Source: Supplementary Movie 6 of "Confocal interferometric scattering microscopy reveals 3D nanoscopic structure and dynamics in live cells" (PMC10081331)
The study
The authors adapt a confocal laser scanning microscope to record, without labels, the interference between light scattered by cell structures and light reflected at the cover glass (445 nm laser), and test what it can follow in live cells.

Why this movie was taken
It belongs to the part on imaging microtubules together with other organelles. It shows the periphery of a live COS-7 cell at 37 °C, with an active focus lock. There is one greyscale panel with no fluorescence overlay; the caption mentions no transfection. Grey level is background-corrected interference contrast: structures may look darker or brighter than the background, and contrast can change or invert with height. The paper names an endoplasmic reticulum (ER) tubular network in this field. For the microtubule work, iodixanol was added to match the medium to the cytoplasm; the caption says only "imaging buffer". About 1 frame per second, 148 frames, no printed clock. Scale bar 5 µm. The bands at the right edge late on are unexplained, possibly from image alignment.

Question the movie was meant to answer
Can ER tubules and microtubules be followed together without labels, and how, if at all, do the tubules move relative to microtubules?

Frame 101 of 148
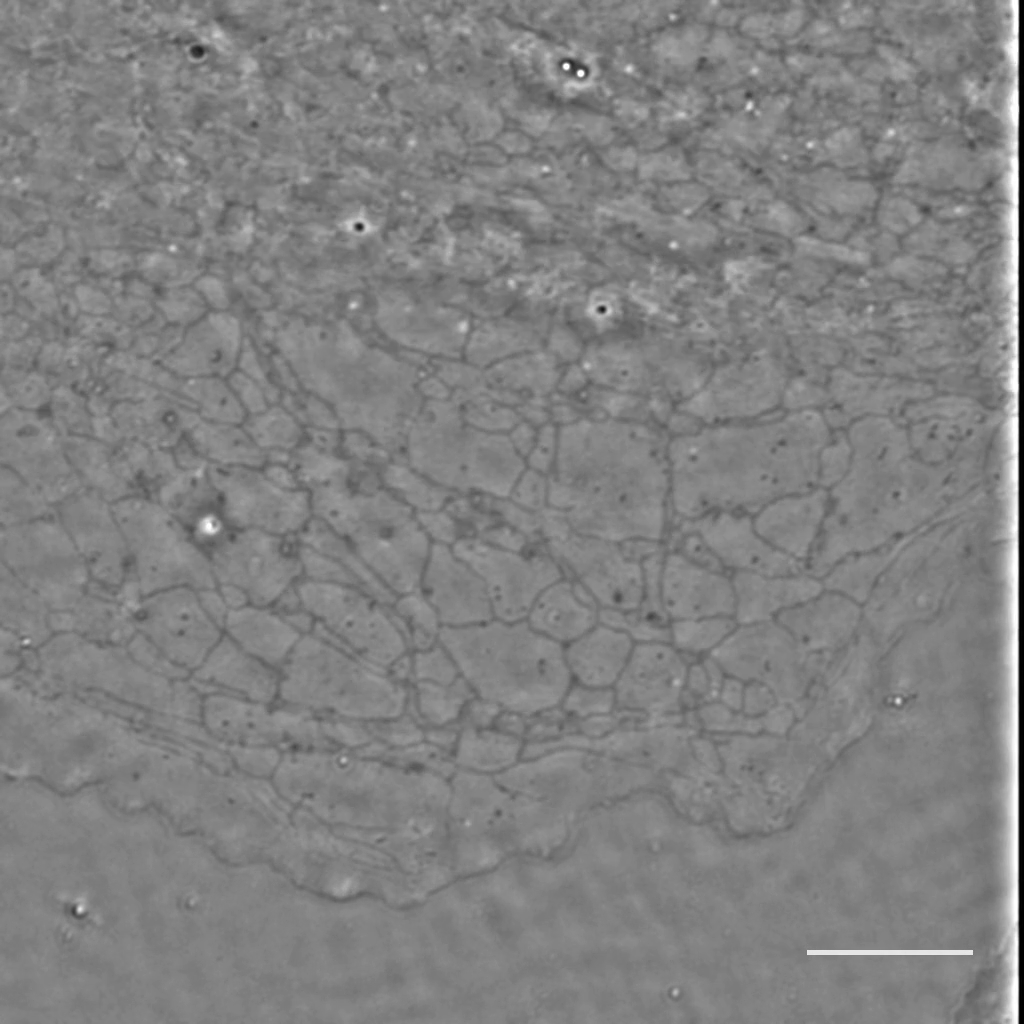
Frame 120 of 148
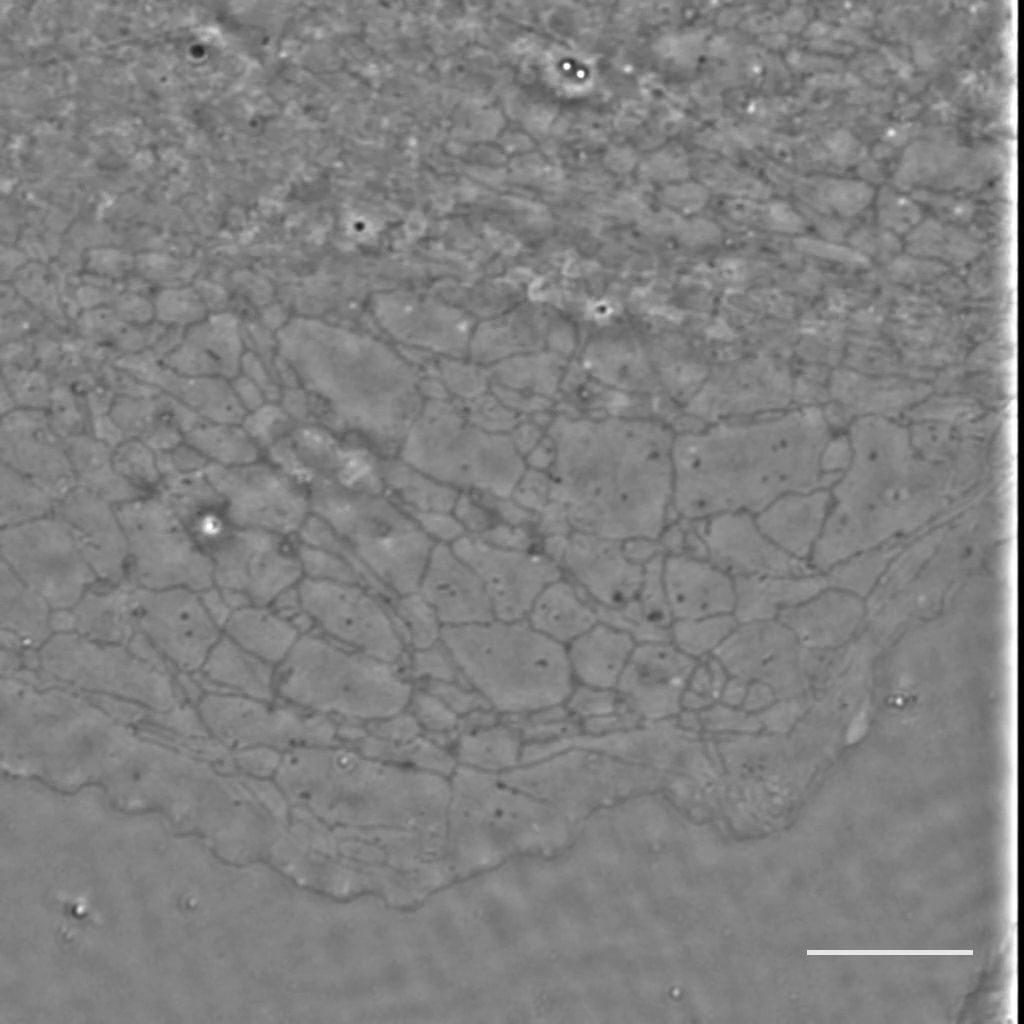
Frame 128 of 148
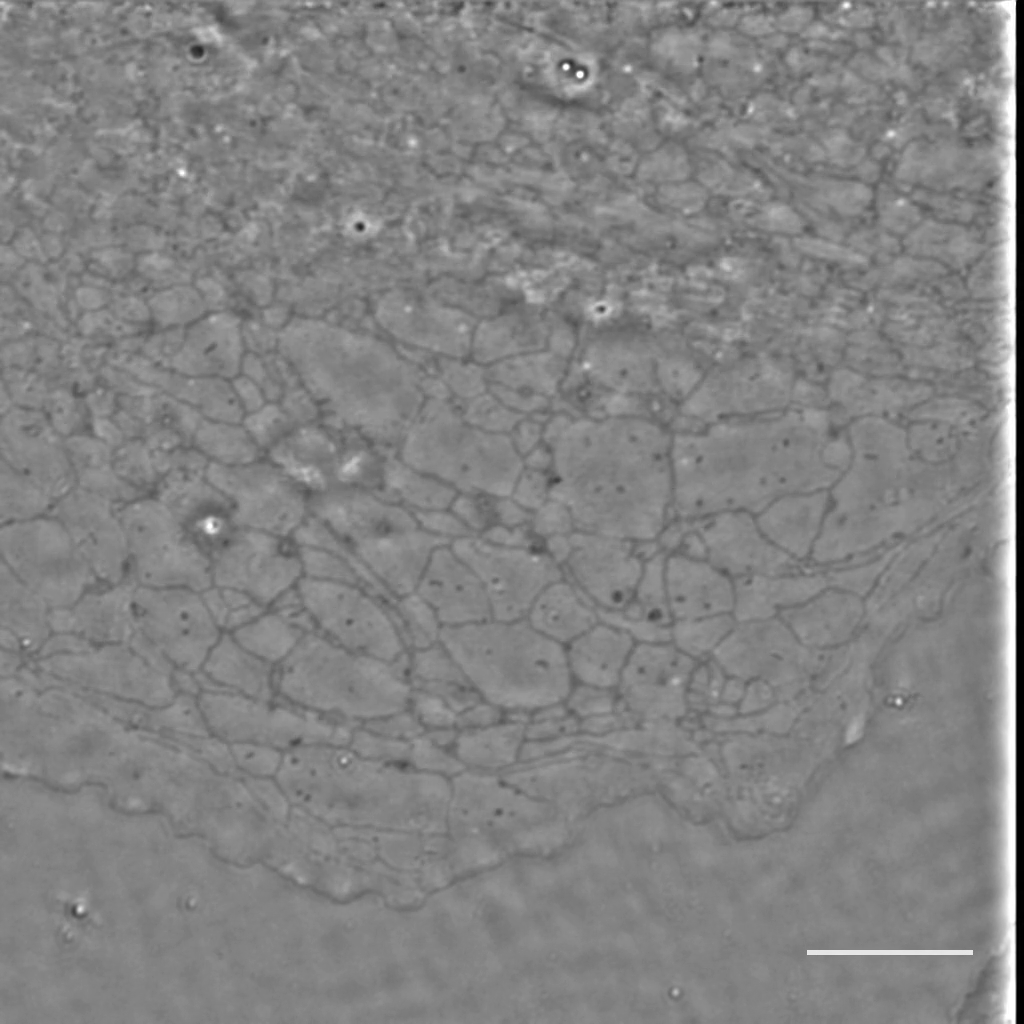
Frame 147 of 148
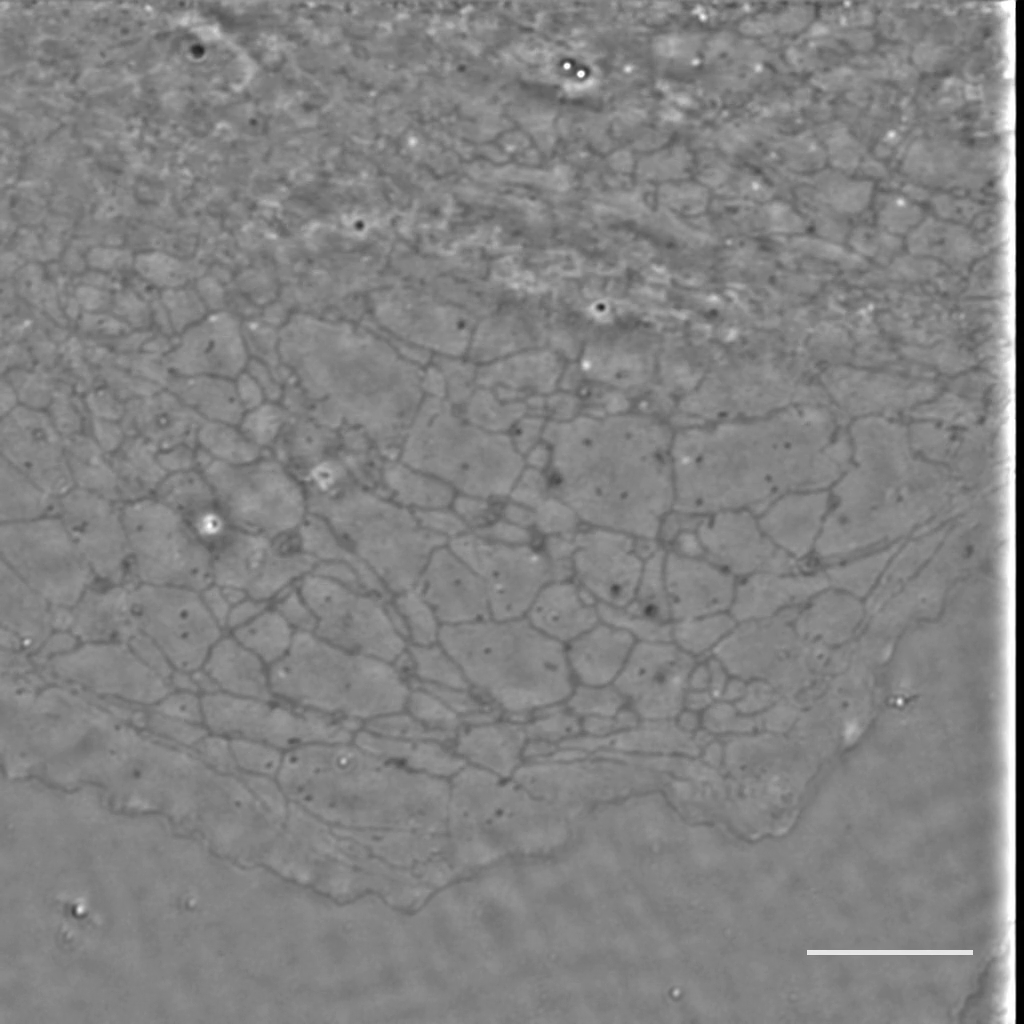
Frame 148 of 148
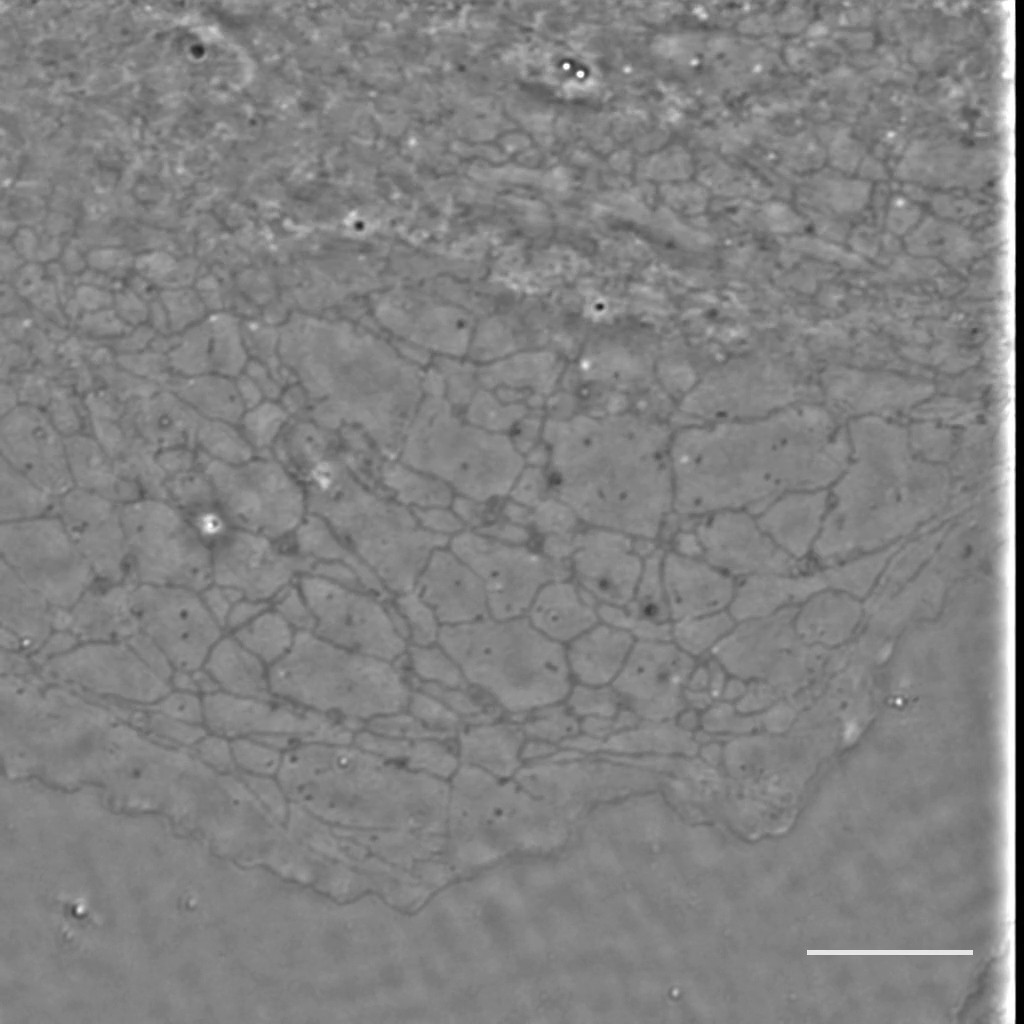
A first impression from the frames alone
The patch spreads, turns into an arc around a grey centre, shifts sideways, then shrinks to one spot. Seen: the patch grows, becomes two lobes or an arc around a greyer centre by about frames 120-128, and its centre appears to shift roughly 1 µm away from the flank before only a compact spot remains. The notes said it did not travel. Inference: spot, ring, then compact remnant resembles a circular membrane ruffle or macropinocytic cup closing, or a ventral actin wave. A membrane rising through an interference fringe could also make the centre go grey; at 445 nm a contrast inversion needs only about 80 nm of height change.

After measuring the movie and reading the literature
A brief bright patch spreads, then fades
Once, in one unlabelled cell, a bright patch of about 1.5 µm² spread over some 15 seconds from a small dot, became a broken ring around a grey centre, and faded to mainly one compact spot; a small ruffle of the cell surface is the likeliest cause, but the film cannot show which structure it is.

The tests that would name this structure (actin, membrane or fluid label, or a z-stack) do not exist for this file, and there is one event in one cell. What follows separates what is seen from what is guessed.

Seen: a patch of altered contrast spreads and fades in the slanting ER net. A dark-haloed dot sits at the site from about frame 72 and becomes a bright point at frame 103. Within six seconds a mottled bright patch of about 1 µm² covers the neighbouring tubules; bright change peaks near 1.5 µm² at frame 121 within a larger dark area. Pixels further from the dot tend to change later (rank correlation 0.69, against 0.10 in one earlier control window), which argues for outward spread. The spread is stepwise, however, and its speed ranges from 0.05 to 0.25 µm/s by estimator. A separate test for change in step everywhere could not discriminate.

From frame 114 a bright bar grows to the upper left, and by frame 122 a lower-left lobe switches on, leaving a broken ring around a slightly darkened centre. The right lobe stays put and fades after frame 128. The centre of change shifts 1.7 µm mainly because new lobes replace old ones. The surviving lobe slides 0.6 µm inward and becomes a compact bright ring with a dark core, brightening again as the film stops; a second small point also remains. Drift is far too small to explain this, and nearby ER stays sharp.

Inferred: spot, expansion, broken ring and inward collapse follow the order described for circular dorsal ruffles, and irregular lobes would suit colliding ruffles. An edge fold in the same cell also looks bright, though smoother. I put a small ruffle or cup at about 45%; uptake is not shown. Internal membranes moving through fringes are a serious rival, since the authors report large contrast changes in ER sheets and the patch starts at a dot that had flared before. Ventral waves in U2OS cells last minutes and darken in reflection, but my slowest speed estimate does not rule them out.

Movie 7 is a crop of the same recording. None of four independent movies showed a convincing repeat, but most are poor tests, and my detector missed smaller changes I can see. The passages read, Fig. 4 and the searched supplements do not mention the event. It is a real, single, unidentified event of a probably familiar kind.

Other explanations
(1) ER sheet/matrix or a vesicle cluster moving through interference fringes, about 25%. For: the paper reports ER-sheet contrast up to ±40% with oscillation over seconds; a dot-like organelle marks the origin and flared once before; mottled texture; lobes switching on and off. Against: one spread and retreat rather than oscillation; a broad dark surround across ER meshes. (2) Ventral membrane lifting or ventral actin/adhesion wave, about 18%. For: spreading front; reflection is sensitive to the gap; my slowest speed estimate (3 µm/min) is not far from the published 1.61±1.06 µm/min. Against: other estimates are 8-15 µm/min; published integrin waves last 6.9±3.2 min and go darker in IRM, here under 1 min and mainly bright, although contrast sign is a weak argument in C-iSCAT. (3) Mitochondrion or vacuole entering focus, about 8%. Against: no single sausage or sphere translates. (4) Drift, focus or processing artefact, about 4%: nearby tubules and static debris stay sharp and in place. Light-induced damage at 445 nm is not tested here; the reviewers accepted the authors' controls.

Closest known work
PMC5481797 (opened, passages; nearest): circular dorsal ruffles start at a spot, expand as a ring, contract, collapse and form macropinosomes, seen in phase contrast. Same: order of events, label-free view. Differs: rings with actin imaging; here a small broken ring, unlabelled. Left as new: only the C-iSCAT appearance of one such possible event within a visible ER net. PMC8355319 (opened, passages): about 88% of quantified macropinosomes formed by extending ruffles colliding with nearby membrane or ruffles; suits irregular lobes, but in macrophages with membrane and PI3K probes. PMC3206032 (opened, passages): ventral F-actin/integrin waves seen by IRM; longer-lived and darker in IRM. PMC10081331 (opened, source): ER-sheet contrast inversions, the nearest same-method precedent. PMC8975811 and PMC4964612 (search hits, not opened): ROCS label-free imaging, so a precedent there is not excluded.

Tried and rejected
SVD test for in-phase change: uninformative (first mode 69%, synthetic in-phase control 73%), so that test does not exclude in-phase change; the onset map and lobe traces argue against it. Fixed threshold (base+25) for area: misses most of the early patch. One front speed: dropped, estimators disagree 0.05 to 0.25 µm/s. Whole-field detector: finds this patch but misses the visible edge fold and earlier flare; Movie 8 result unusable. Drift and duplicated frames: rejected as causes. Movie 7 as replicate: rejected, same recording. A clean shrinkage to one spot: rejected, it brightens again and a second point remains. 80 nm inversion distance: paper uses 110 nm. Not run: front test at random sites, registered Movie 8.

